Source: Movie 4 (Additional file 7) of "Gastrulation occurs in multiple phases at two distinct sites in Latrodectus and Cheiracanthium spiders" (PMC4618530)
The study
The authors film living spider embryos of three species, trace individual cells by hand from frame to frame, and combine this with dye labelling and histology to examine cell movements during gastrulation. The embryo at this time is a germ disc, a sheet of cells resting on a large yolk mass.

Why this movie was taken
It follows cells at the rim of the germ disc in a late gastrula of the brown widow, Latrodectus geometricus. It is one external view of one untreated living embryo, immersed in mineral oil to clear the chorion. The greyscale is the ordinary image, with no fluorescent marker. Yellow and blue are false colours painted on two sets of cells chosen by the authors; blue daughter cells are also followed while visible. Elapsed time is about 20 h over 51 frames (roughly 24 min per frame if evenly spaced; original capture was every 3–5 min). No clock, scale bar or labels are printed; eggs are 0.7–1.0 mm across.

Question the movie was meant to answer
How do individual surface cells at the rim of the germ disc behave during late gastrulation?

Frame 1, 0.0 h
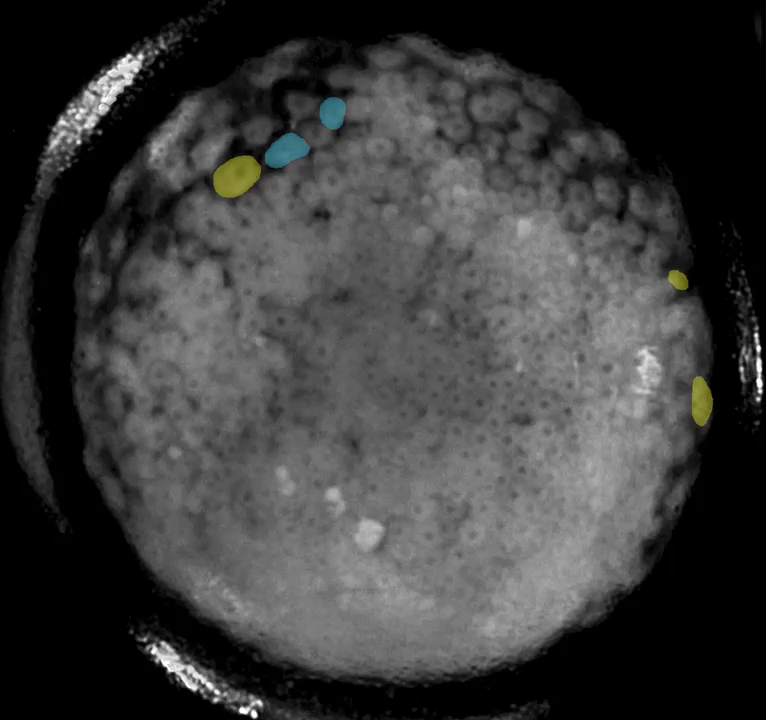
The germ disc is a sheet of embryonic cells lying on a large yolk mass, the food store that fills most of the egg. In other spiders, gastrulation takes cells beneath this sheet to form mesoderm and endoderm, both near the disc centre and at its rim. A group of signalling cells, the cumulus, also travels from the centre toward the rim and helps set the dorsal side, and the disc is later reshaped into the germ band. The rim is where the embryo proper meets the sparser cells over the yolk. Its cells could spread over the yolk, stay in the surface sheet, or sink beneath it, and tracking individual cells can help separate these fates.

At this starting point the disc is already a broad, continuous sheet. Its central cells are small and closely packed, each probably marked by its nucleus as a dark spot in paler cytoplasm. Toward the rim the cells are larger, rounder and separated by dark gaps, suggesting looser contact. Five tracked cells, three in one set and two in the other, lie exposed at this margin, and a nucleus is visible in the largest. None has visibly begun to leave the surface, though an external view cannot show what lies beneath, and one frame cannot show movement.

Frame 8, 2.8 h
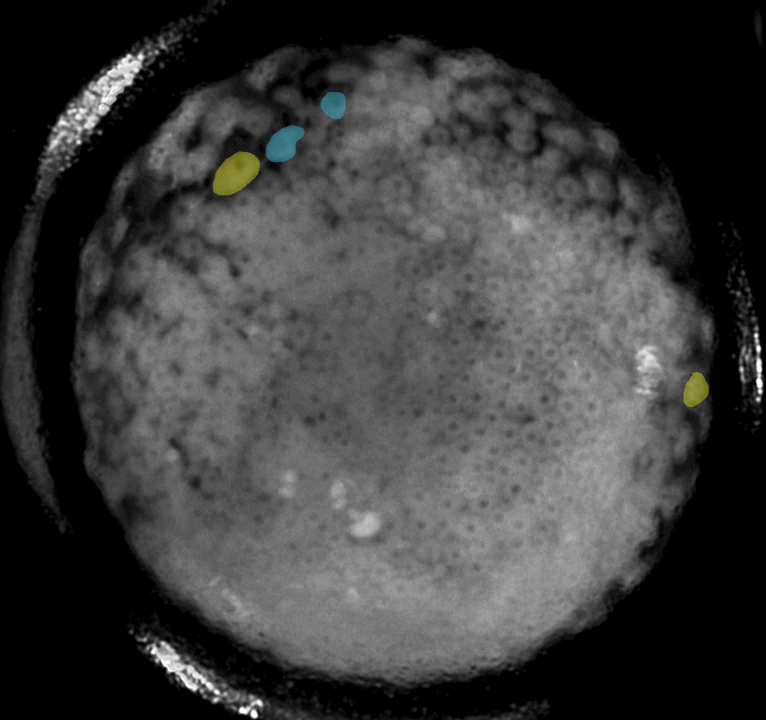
One rim cell has left the visible surface, most likely by sinking beneath it. Of the two tracked cells on the far flank of the disc, the smaller loses about two thirds of its exposed area within 0.4 h, is a sliver at 0.8 h and is gone by 1.2 h. Steady loss of exposed area is what internalization looks like from outside: a cell probably narrows its outer face and moves its body inward as neighbours close over it. Because it sat near the embryo's visible edge, it could instead have slipped out of view. Its tracked neighbour weakens that reading, since it moves slightly toward the disc rather than over the horizon, while its own exposed face becomes shorter.

The other three tracked rim cells remain exposed and keep their order. Their outlines vary from moment to moment, with no clear division or sustained shrinkage. Rim cells therefore do not all leave together. Between the tracked row and the far flank, the smooth disc sheet takes over the inner edge of a belt of rounded marginal cells, by flattening, covering or sinking of those cells. On the near flank, the clefts between cells change shape without becoming more extensive.

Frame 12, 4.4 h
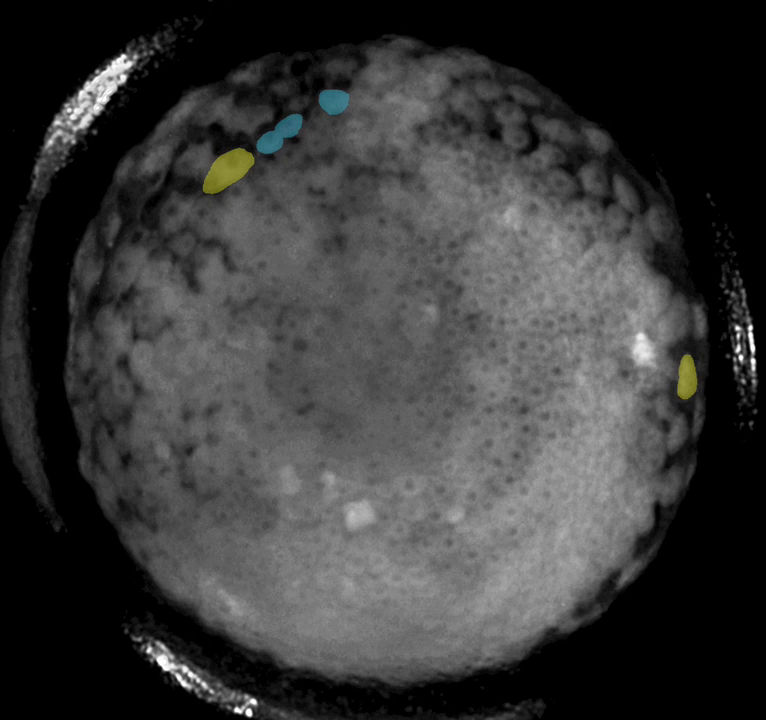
A rim cell has divided while staying in the surface sheet, so the rim is adding cells here even though it lost one elsewhere. The middle of the three neighbouring tracked cells becomes two by 3.2 h. Its bent, elongated outline at 2.8 h, which I did not read as division, was probably an early sign of it. The daughters lie side by side along the rim, so the spindle probably lay parallel to the surface, giving both an outer face. Each shows roughly half the mother's area, as expected from division with little growth, so their smaller faces are not evidence of ingression. Both are still exposed and touching more than an hour later.

The large neighbouring cell stretches to a point by 3.2 h, then partly rounds up by 4.0 h, so this is reversible shape change rather than steady constriction. The far-flank cell grows narrower and longer along the rim. That might be early narrowing of its outer face, but the oblique view there could exaggerate it.

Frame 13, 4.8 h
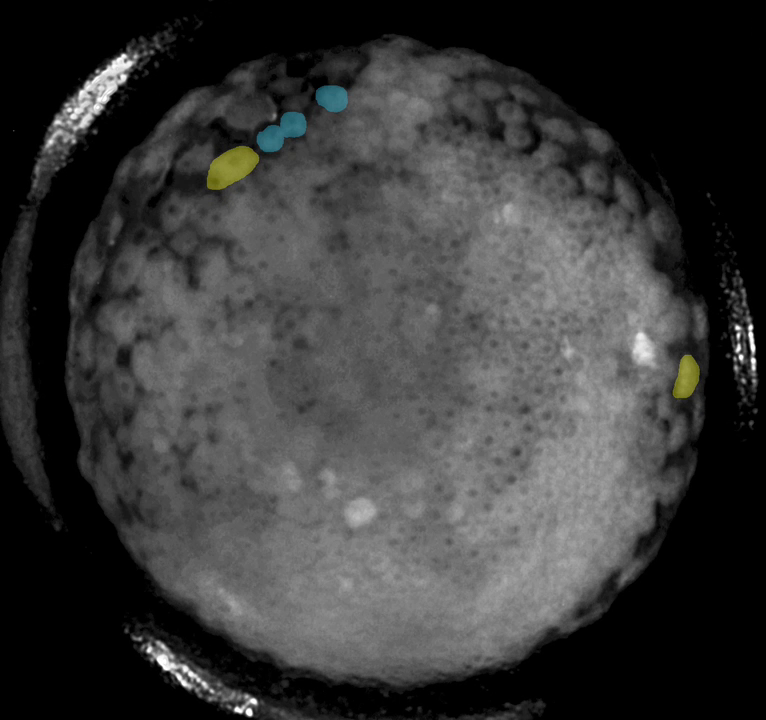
The tracked rim cells all stay in the surface sheet, and none shows steady loss of its outer face. The two daughters change from elongated to nearly round and keep a narrow contact. Each exposes about a quarter more area than at 4.4 h, close to its size just after division, so division has not been followed by ingression so far. Rounding with so little shared border suggests that cortical tension outweighs adhesion here, as expected where contacts are loose.

The large neighbour remains broad, and the far-flank cell widens again without getting shorter. That weakens my suggestion that its narrowing was early apical constriction; it now looks more like reversible shape change.

Just outside the daughters, a large unmarked cell goes from a lobed outline to a smooth oval, with dark space around it. It could be rounding before mitosis or simply pulling in its edges. On the near flank, one cleft partly closes while a small dark gap elsewhere widens, so contacts are probably being remodelled locally, although a cell sinking at that gap cannot be excluded.

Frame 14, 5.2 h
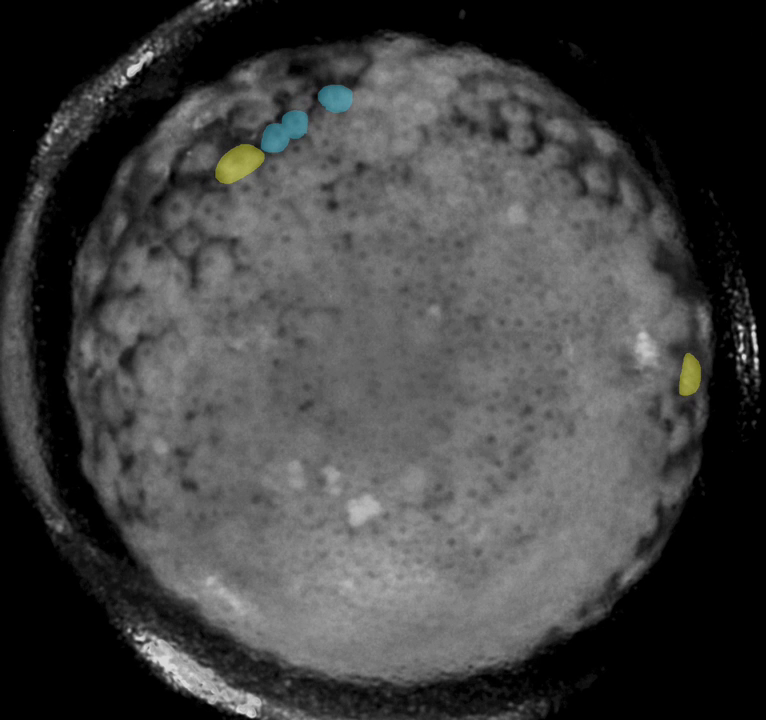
The rim cells remain in the surface sheet, and the main change is in how the neighbours touch. The two daughters draw together and replace their narrow contact with a broader one, while the large cell beside them becomes a more compact oval and almost meets the nearer daughter. Their exposed areas change by only about a tenth, so this looks like reversible adjustment of adhesion and cortical tension rather than the start of ingression. It also suggests that the daughters' loose contact at 4.8 h was temporary, perhaps part of respreading after division. Much of the cells' shift is shared by the whole embryo, so it is not evidence of migration.

The large unmarked cell outside them no longer shows a smooth oval outline, and there is no clear pair of daughters. The lighting also changes at this moment, so its apparent loss of area cannot be taken as sinking, and rounding before mitosis is neither supported nor excluded. On the near flank, the dark gap changes shape but stays open, so its neighbours have not sealed over it.

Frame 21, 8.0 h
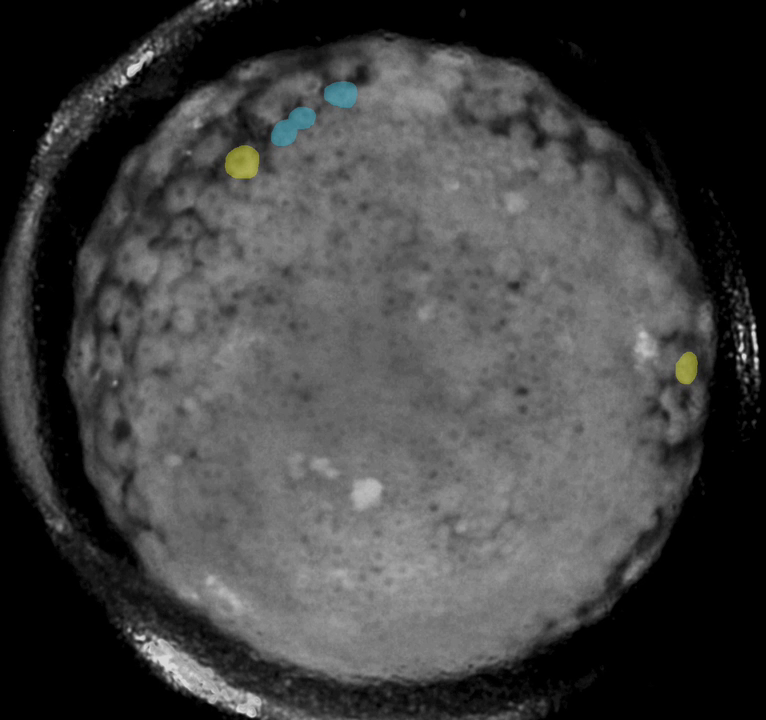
Two tracked rim cells now expose less surface, but neither is shrinking steadily. The large cell beside the daughters goes from a long oval to a compact, nearly round face, losing over a quarter of its outline area. Most of that loss is over by 6.8 h, after which its size holds. A gap opens toward the nearer daughter by 5.6 h and widens to about 7.6 h, so the contact between them is lost. The far-flank cell shortens along the rim almost entirely between 6.8 and 7.2 h, then also holds, as clefts become clearer beside it.

The smaller faces last longer than earlier shape changes, so early narrowing before sinking is possible. A step followed by a plateau also fits plain rounding as contacts are released, and oblique viewing limits the evidence on the far flank. I would therefore call ingression only a possibility here.

The tracked cell on the other side of the daughters hardly changes. The daughters alternate between broad and narrow contact and end about a fifth smaller, but stay paired in the sheet. The earlier closing of the gap beside them was temporary, so contacts here are still being remodelled.

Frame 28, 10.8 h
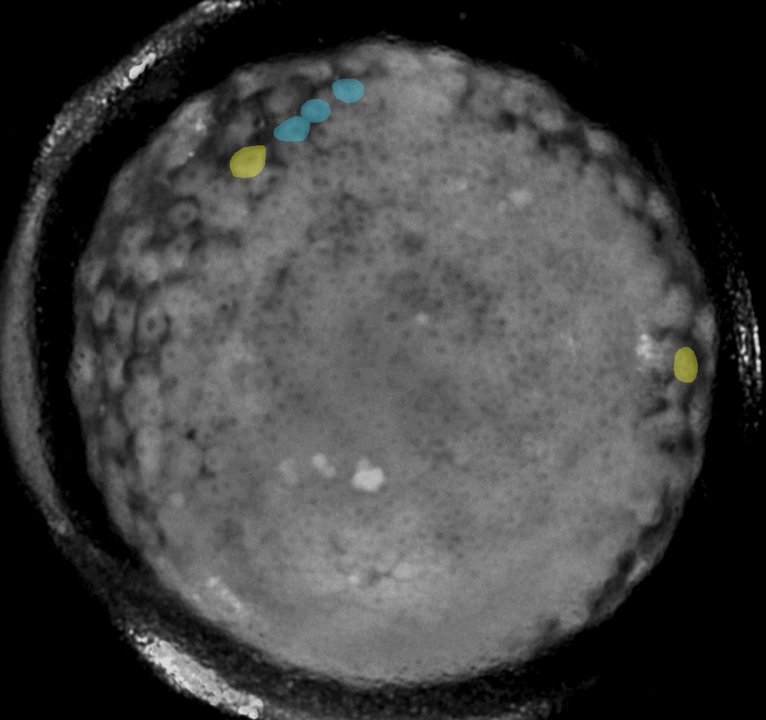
The tracked rim cells hold their place in the surface sheet, so the possible early ingression I raised at 8.0 h is not supported. The large cell beside the daughters widens to an oval by 10.0 to 10.4 h, then draws out a corner toward the nearer daughter and returns to its 8.0 h area. It never regains its starting size. The far-flank cell lengthens and shortens repeatedly, ending slightly longer along the rim. A committed ingressing cell would be expected to keep narrowing, so these look like reversible contractions, probably from fluctuating actomyosin tension.

The daughters move slightly apart, briefly losing contact at 10.4 h and regaining it, and the farther one approaches its next tracked neighbour. The row is therefore becoming more evenly spaced, without cell loss or division. Just outside it, an unmarked cell becomes clearer in what was dark space at 8.4 h. It may be moving in from the yolk side, or be a deeper cell seen through the gap.

Between the row and the far flank, the rim itself advances: the smooth sheet reaches farther toward the horizon and the belt of rounded cells narrows by about a quarter. Those cells may be joining the sheet, being covered or sinking.

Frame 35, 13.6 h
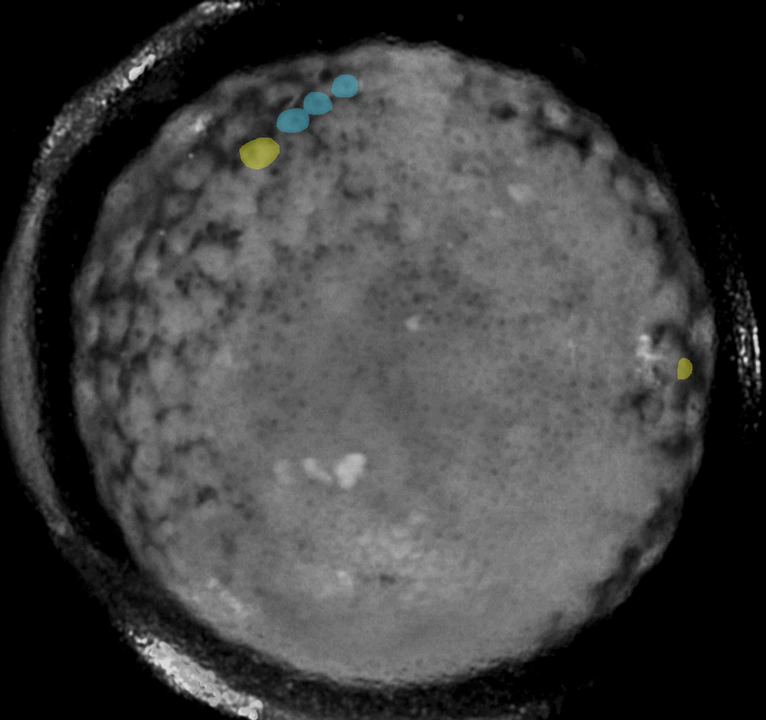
The remaining tracked far-flank cell is now probably sinking beneath the surface. Its outer face fluctuates until 12.4 h, then narrows in every later frame, reaching roughly a third to two fifths of its 10.8 h area. It barely moves toward the horizon, and its disc-ward border straightens as pale sheet takes up the space it leaves, so covering by neighbours or apical constriction fits better than slipping from view. The 10.8 h note was right that its earlier changes were reversible, but they did not rule out later ingression. Part of it is still exposed, so the process is incomplete.

The tracked row behaves differently. The large cell beside the daughters loses about a fifth of its face at 11.2 h and regains it by 12.4 h, and the farther daughter loses about a quarter by 12.8 h, stays small at 13.2 h and recovers by 13.6 h. The daughters part briefly at 12.0 h and touch again. The row shortens by about a tenth as its end cells draw closer, without anyone leaving.

On the near flank, dark clefts spread farther into the disc from 12.0 h, outlining pale, rounded masses. The sheet may be loosening there, or deeper cells may be showing through it.

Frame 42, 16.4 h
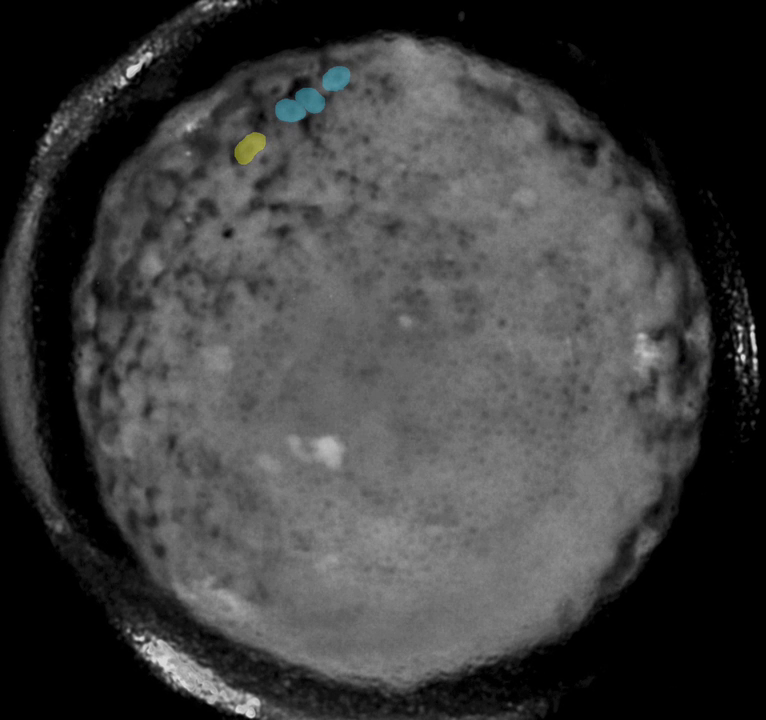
The far-flank cell has now left the surface, completing the sinking I inferred at 13.6 h. Its outer face shrinks to a speck by 15.2 h and is gone by 15.6 h, about 3 h after steady shrinkage began, with almost no movement toward the horizon. Pale sheet on its disc side widens into its place, so neighbours closing over a narrowing apex explain this better than a cell slipping from view, though its route below is hidden.

The large cell beside the daughters may be starting to follow. It keeps a broad face until 15.6 h, then loses over a quarter of it by 16.4 h, becoming narrow and slightly waisted as a gap opens toward the nearer daughter. Its earlier contractions reversed at least in part, and the waist could mean division, so ingression is only possible.

The daughters stay exposed and in contact. The next tracked cell loses about two fifths of its face between 14.0 and 14.4 h and then regains most of it, and the gap beside it widens and closes again. A large, quick loss of outer face therefore need not lead to sinking.

On the near flank, many pale, rounded masses become less distinct, while one cleft draws in to a small dark pit by about 14.4 h that persists. Surface cells may be closing over deeper ones, which weakens the idea of general loosening.

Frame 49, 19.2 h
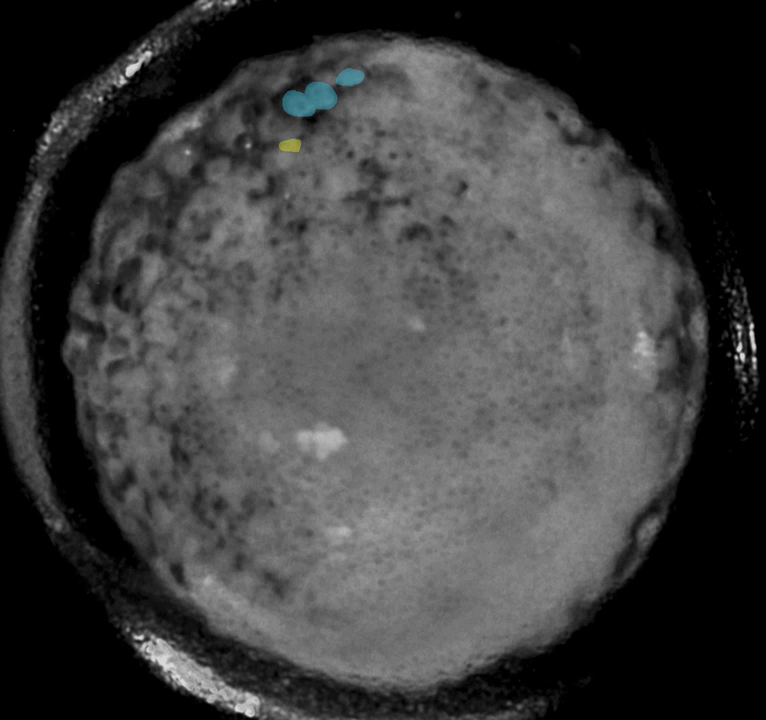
The large rim cell beside the daughters is now probably sinking, as I suspected at 16.4 h. Its outer face narrows from 16.8 h, flattens to a thin bar by 17.6 h, then shortens, leaving somewhat over a third of its 16.4 h area. No second daughter is marked, so the earlier waist was probably not division. Pale tissue closes in along both long sides of the bar: one body fills the space toward the daughters, and another keeps pace with it on the disc side, either a neighbour or the cell's own body beneath the surface. Covering by neighbours, with or without apical constriction, fits this well.

The cell also travels by about its own length, mainly along the rim and partly disc-ward, until it lies on the daughters' disc side. The adjoining sheet drifts the same way by a fifth to a half as much, so the cell's own displacement is smaller than it looks. It ends well inside the horizon and is not slipping from view. Part remains exposed.

The daughters broaden their contact and enlarge their faces by about a fifth. The next tracked cell flattens at the last moment, but oblique viewing there could explain this. Surface-staying and sinking cells thus lie side by side.

On the near flank, the pit closes by 17.2 h, but clefts sharpen around rounded marginal cells from 17.6 h, so sealing there was only local.

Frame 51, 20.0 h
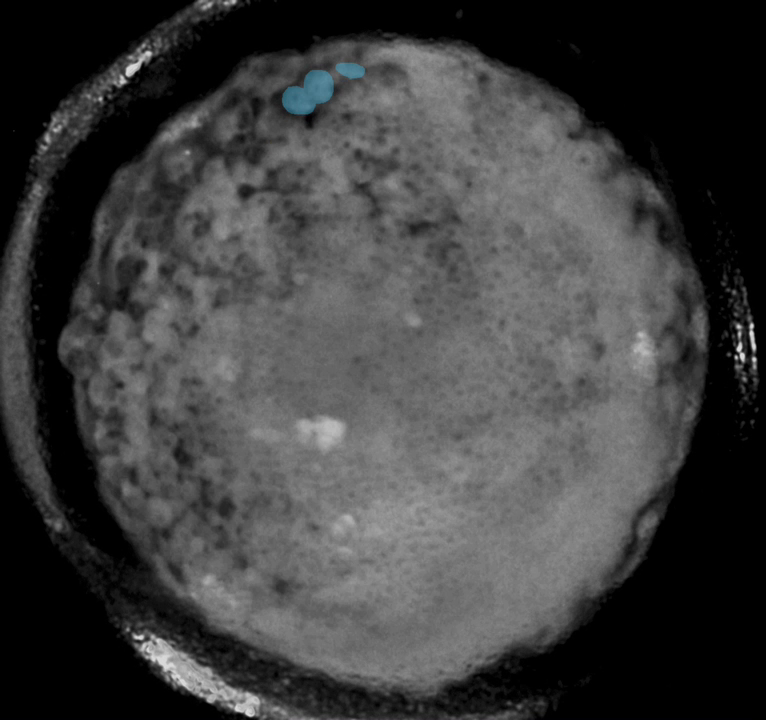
The large rim cell has now left the surface, completing the sinking I inferred at 19.2 h. Its outer face loses roughly another third by 19.6 h and is gone by 20.0 h, on the disc-ward side of the daughters and well inside the horizon. Pale tissue covers its last position, with at most a thin dark seam and no open pit, so neighbours probably sealed over it. Its later path is hidden, so its fate cannot be read here; in the related spider Parasteatoda, cells internalizing at the rim become peripheral endoderm and mesoderm [PMC9535882].

All three cells of its marked set have thus disappeared, at about 1.2, 15.6 and 20 h, so they sank individually rather than folding in together. The other set remains exposed throughout, including both daughters, so rim position and division alone do not dictate sinking. The sets were probably marked with the outcome already known, so this clean split shows that both behaviours exist, not how common they are. The farther daughter and next tracked cell shift slightly yolkward, mostly with the whole embryo.

Towards the far flank, the smooth sheet now nearly reaches the horizon and few rounded cells remain outside it. Deeper in the disc near the tracked row, a dark pit is open at 19.6 and 20.0 h, possibly another ingression site or a widening cleft.

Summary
The germ disc is an embryonic sheet on yolk, and its rim both keeps cells at the surface and appears to send cells beneath it. Three of the five tracked rim cells left view one by one. A small far-flank cell was gone by 1.2 h, its larger neighbour shrank steadily from about 12.4 h and was gone by 15.6 h, and the large cell beside the daughters shrank from about 15.6 h and was gone by 20.0 h. Neighbours closing over a constricting outer face is the likely mechanism, though neither actomyosin nor the cells' route below is visible. The two later cells had fluctuated in area for hours, and the large one never regained its starting size, so early shrinkage did not predict immediate exit.

The other two cells stayed in the sheet. One divided by 3.2 h, and its daughters remained exposed, repeatedly narrowing, losing and regaining their contact before broadening it late on. The other lost about two fifths of its face at 14.4 h and recovered most of it. Towards the far flank, the smooth sheet advanced over a belt of rounded cells that shrank to little more than a third of its initial apparent width. On the near flank, clefts opened and closed, and rounded cells were again sharply outlined by 20.0 h.

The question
The movie answers this partly. Individual rim cells in the late gastrula follow at least two behaviours: some narrow their outer face and leave the surface singly, while others stay exposed and can divide there. The daughters' persistence from 3.2 to 20.0 h is clear. Among the frames shown again, 4.8, 8.0 and 16.4 h bracket the far-flank cell's loss, and 16.4 and 20.0 h bracket the large cell's disappearance. That last case is the strongest for sinking, because the cell vanished well inside the horizon as pale tissue closed in from both sides. The first loss is weakest, because the cell was small and near the visible edge. Depth and final fate are hidden, and five cells probably marked by known outcome cannot give frequencies. Ingression at the rim fits earlier work on cobweb spiders, including some Latrodectus [PMC9574639].

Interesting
1. The two later exits took roughly 3 and 4.5 h of shrinkage after hours of fluctuation, and a surface-staying cell made a comparably deep loss and recovered. Rim cells may fluctuate until a ratchet stabilizes the narrowed apex. I am moderately sure of the timing, since the outlines are hand-traced, but unsure of the mechanism. Live myosin and membrane markers, with myosin inhibition, would test it.

2. The large cell travelled about its own length before disappearing, mostly along the rim and partly disc-ward, to the disc side of its surface-staying neighbours. Adjoining tissue drifted the same way by a fifth to a half as much, so it may be carried, pulled toward an entry site or crawling. I am fairly sure of some relative movement but not its cause. Labelling single cells and imaging them in depth, or laser-cutting neighbouring contacts, could separate these.

3. Regions of the rim diverge: between the tracked row and the far flank the smooth sheet steadily replaces rounded cells and nearly reaches the horizon by 20.0 h, while the near flank remains cleft. The sheet may spread over these cells, absorb them or be joined by their flattening. In other spiders, dorsal rim cells enlarge and become squamous as the dorsal field forms [PMC9574639], so the two regions could differ along the dorsoventral axis. I am fairly sure of the advance, which continues under constant lighting, but not of its cause or axis. Light-sheet imaging of the whole rim with dorsal and mesendoderm markers would test it.

